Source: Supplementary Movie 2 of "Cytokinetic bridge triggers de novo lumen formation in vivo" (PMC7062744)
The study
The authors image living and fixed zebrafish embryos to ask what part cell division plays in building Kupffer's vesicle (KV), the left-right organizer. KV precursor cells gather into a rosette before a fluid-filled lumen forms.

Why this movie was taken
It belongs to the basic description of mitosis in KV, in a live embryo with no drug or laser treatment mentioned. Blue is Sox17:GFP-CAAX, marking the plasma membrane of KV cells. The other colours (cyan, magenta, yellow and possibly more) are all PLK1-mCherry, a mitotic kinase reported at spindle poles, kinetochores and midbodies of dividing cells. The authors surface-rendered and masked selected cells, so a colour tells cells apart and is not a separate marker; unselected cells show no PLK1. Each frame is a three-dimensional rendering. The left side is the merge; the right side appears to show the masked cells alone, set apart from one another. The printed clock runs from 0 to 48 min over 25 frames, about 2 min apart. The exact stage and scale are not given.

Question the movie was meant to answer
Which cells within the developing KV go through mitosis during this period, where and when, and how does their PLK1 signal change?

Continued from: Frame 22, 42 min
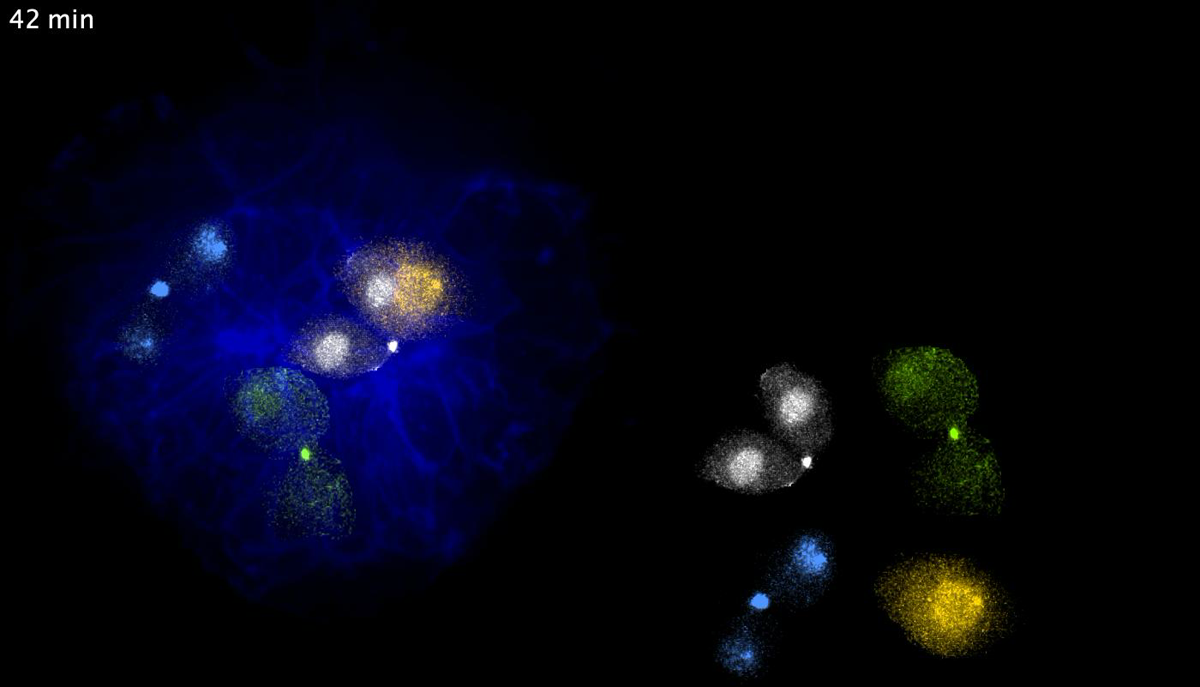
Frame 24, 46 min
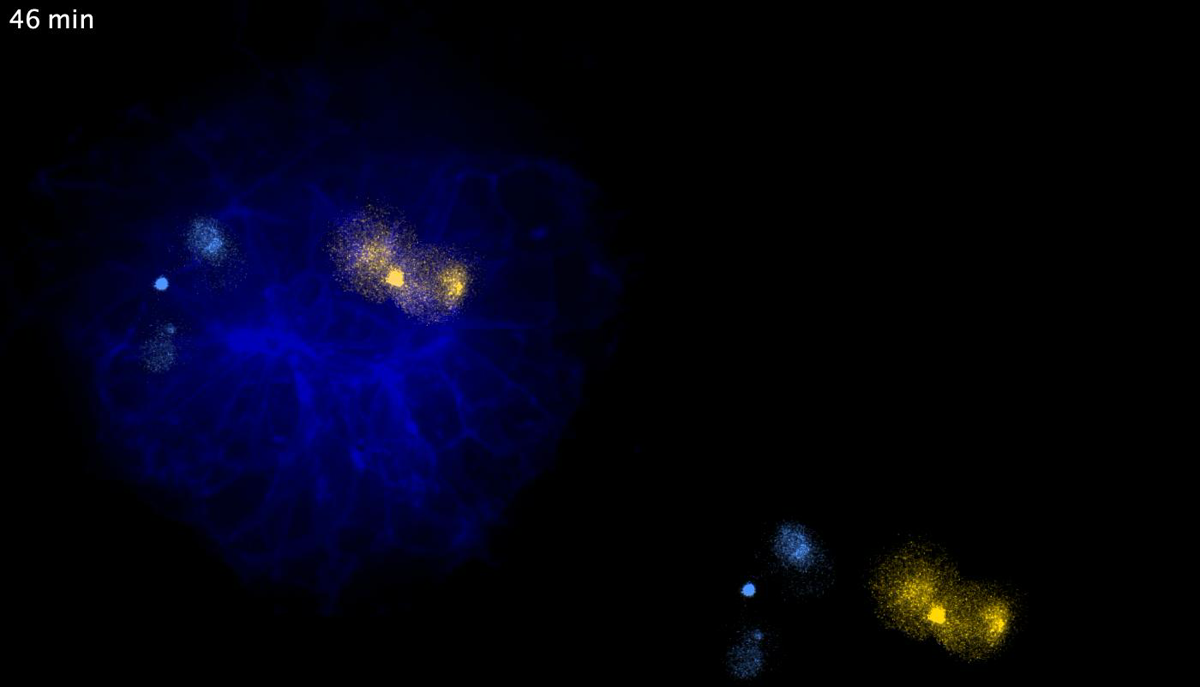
The newly shown precursor beside the main rosette goes through anaphase and reaches a presumptive midbody within four minutes. By 44 min two PLK1-bearing chromosome sets sit near opposite ends of the elongated cell. By 46 min a waist separates two daughters, and one bright focus marks the cleavage site. Its division axis lies roughly across the direction of the main centre. The focus sits slightly to the centre-facing side of the line between the daughters, which might be the start of apical placement, but neither daughter visibly reaches the centre yet.

The peripheral pair's nuclei dim while its compact midbody persists between them, consistent with PLK1 loss at mitotic exit and retention in the bridge. The apical midbody of the earlier main-rosette pair remained in place at 44 min but shrank; that pair is then no longer shown. Membrane now looks more continuous between the two centres, possibly rosette merging, although removal of overlying masked cells could explain it. No lumen is evident.

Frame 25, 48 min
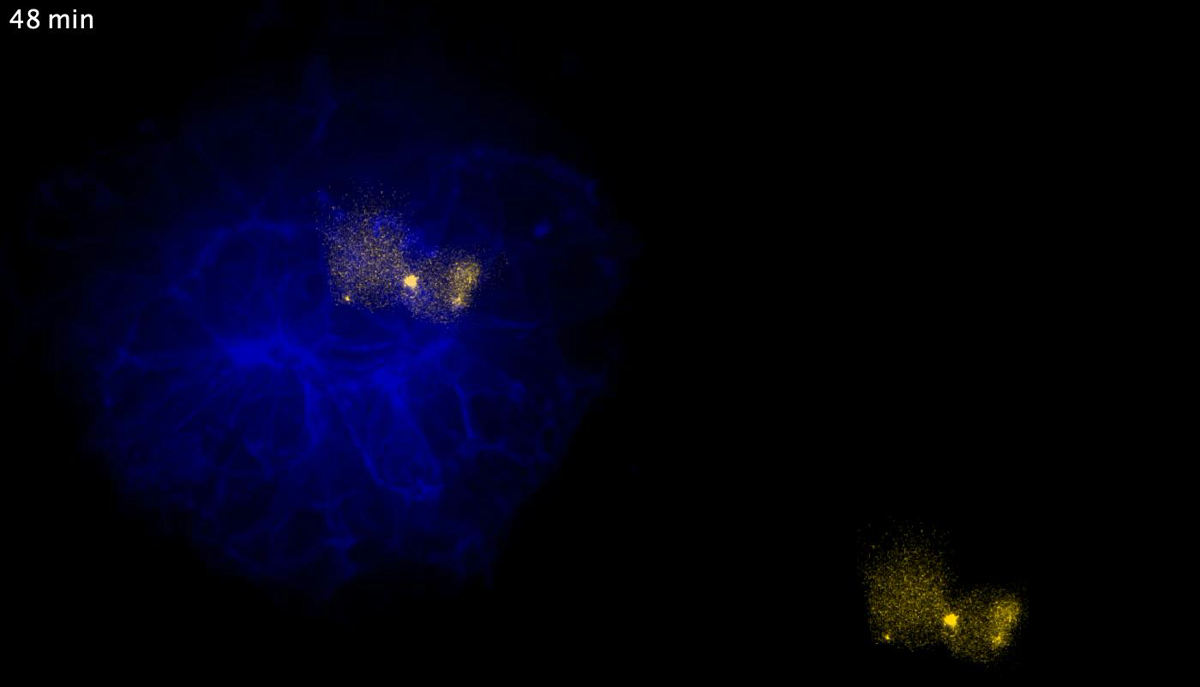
The last precursor pair beside the main rosette continues to leave mitosis while its daughters stay joined at a presumptive midbody. The larger daughter's central PLK1 gives way to a faint, even haze, consistent with falling PLK1 at mitotic exit, while its sister keeps a nucleus-like patch; straight mask edges now clip the pair, so daughter size is not reliable. Each has a small punctum toward the rosette side, possibly a centrosome. If so, both may be turning toward the future apical side. In other KVs, many cells start a cilium at a centrosome inside the cell body before it moves to the forming apical membrane (PMC10212091), so such movement could bring cilia to the lumen. The midbody remains at the waist, so it has not become clearly apical; two minutes is too short to rule that out.

Two membrane-rich centres remain distinguishable, joined by Sox17-marked strands with narrow membrane-poor slits between them. The slits could be cell interiors or the earliest intercellular space, so merging is incomplete and no open lumen can be claimed. Over 48 min, selected precursors divided both beside the rosettes and peripherally, with PLK1 passing from poles and chromosomes to midzone and midbody. Only some midbodies became apical while shown, each pair being followed only briefly, and masking prevents counting all divisions.

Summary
Sox17-expressing precursors build Kupffer's vesicle by gathering their apical ends into rosettes, and here they keep dividing while that architecture consolidates. At 0 min two membrane-rich rosette centres are present, with one precursor dividing in the main rosette and another at the cluster's edge. From about 12 to 30 min the divisions shown lie between the rosettes, around the second one and in its periphery. From 26 to 48 min they occur both beside the main rosette and near the second. PLK1 follows mitosis as expected: it marks presumptive kinetochores and spindle poles at metaphase (18, 28 min), then a midzone row, then one midbody-like focus, while nuclear signal falls apart from jumps in rendering. Well-followed cells go from metaphase to midbody in about 4 to 8 min. Some midbodies settle at a rosette centre, whereas others stay between the daughters for as long as they are shown. Meanwhile the cluster rounds up and the centres draw together in projection. No open lumen is evident by 48 min, and the two centres remain joined but distinguishable.

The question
The movie answers this partly. Eleven selected precursors are shown in mitosis, both rosette-associated and peripheral, spread across the whole period. Their PLK1 sequence is clear: plate and poles at 18 and 28 min, separated chromosomes at 30 and 38, midzone puncta at 32 and 40, and midbodies at 28, 34 and 42. Placement differs too, with an apical midbody beside the main rosette at 42 min and a non-apical one in the peripheral pair. Because unselected cells show no PLK1, neither the total number of divisions nor any true spatial or temporal order can be established. Mitotic entry is not clearly captured, and lineage after masking ends is lost.

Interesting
First, two pairs place their midbody at a rosette centre (about 22 to 30 min and 34 to 44 min). In the main-rosette pair it moves from about a quarter to over half of the inter-nuclear distance off the line between the nuclei, and both daughters taper to it. This could preserve shared apical contact or help seed the lumen; in other KVs, cytokinetic bridges come to point at the rosette centre before the lumen opens (PMC12148018). Placement is fairly certain; function is a guess from this movie. Imaging aPKC, ZO-1 or Rab11 with the midbody, then ablating it, would test this.

Second, precursors divide in different directions. Both clearly apical midbodies follow spindles lying across the direction of a centre, while more radial divisions leave one daughter farther out. Orientation is not sufficient, because the peripheral cell of 34 to 46 min also divided across that direction without an apical midbody; nearness to the centre may matter too. Orientation is not fixed either: the first rosette cell's axis appears to turn from across to nearly radial between 0 and 4 min. I am moderately unsure, given few cells, brief tracks and projection; three-dimensional tracking to lumen stage and spindle-orientation perturbation would test it.

Third, the centres are about a third closer at 48 min than at 0 min, and the cluster's length-to-width ratio falls from about 1.5 at 10 min to about 1.1, suggesting rosettes converge while cells divide. In other KVs, small rosettes coalesce as the organ rounds, before lumen formation (PMC12148018). Confidence is moderate for the projected change but low for its cause, because tilt, embryo rotation or rendering could contribute. Three-dimensional distance measurements with and without blocked mitosis would test whether division contributes.

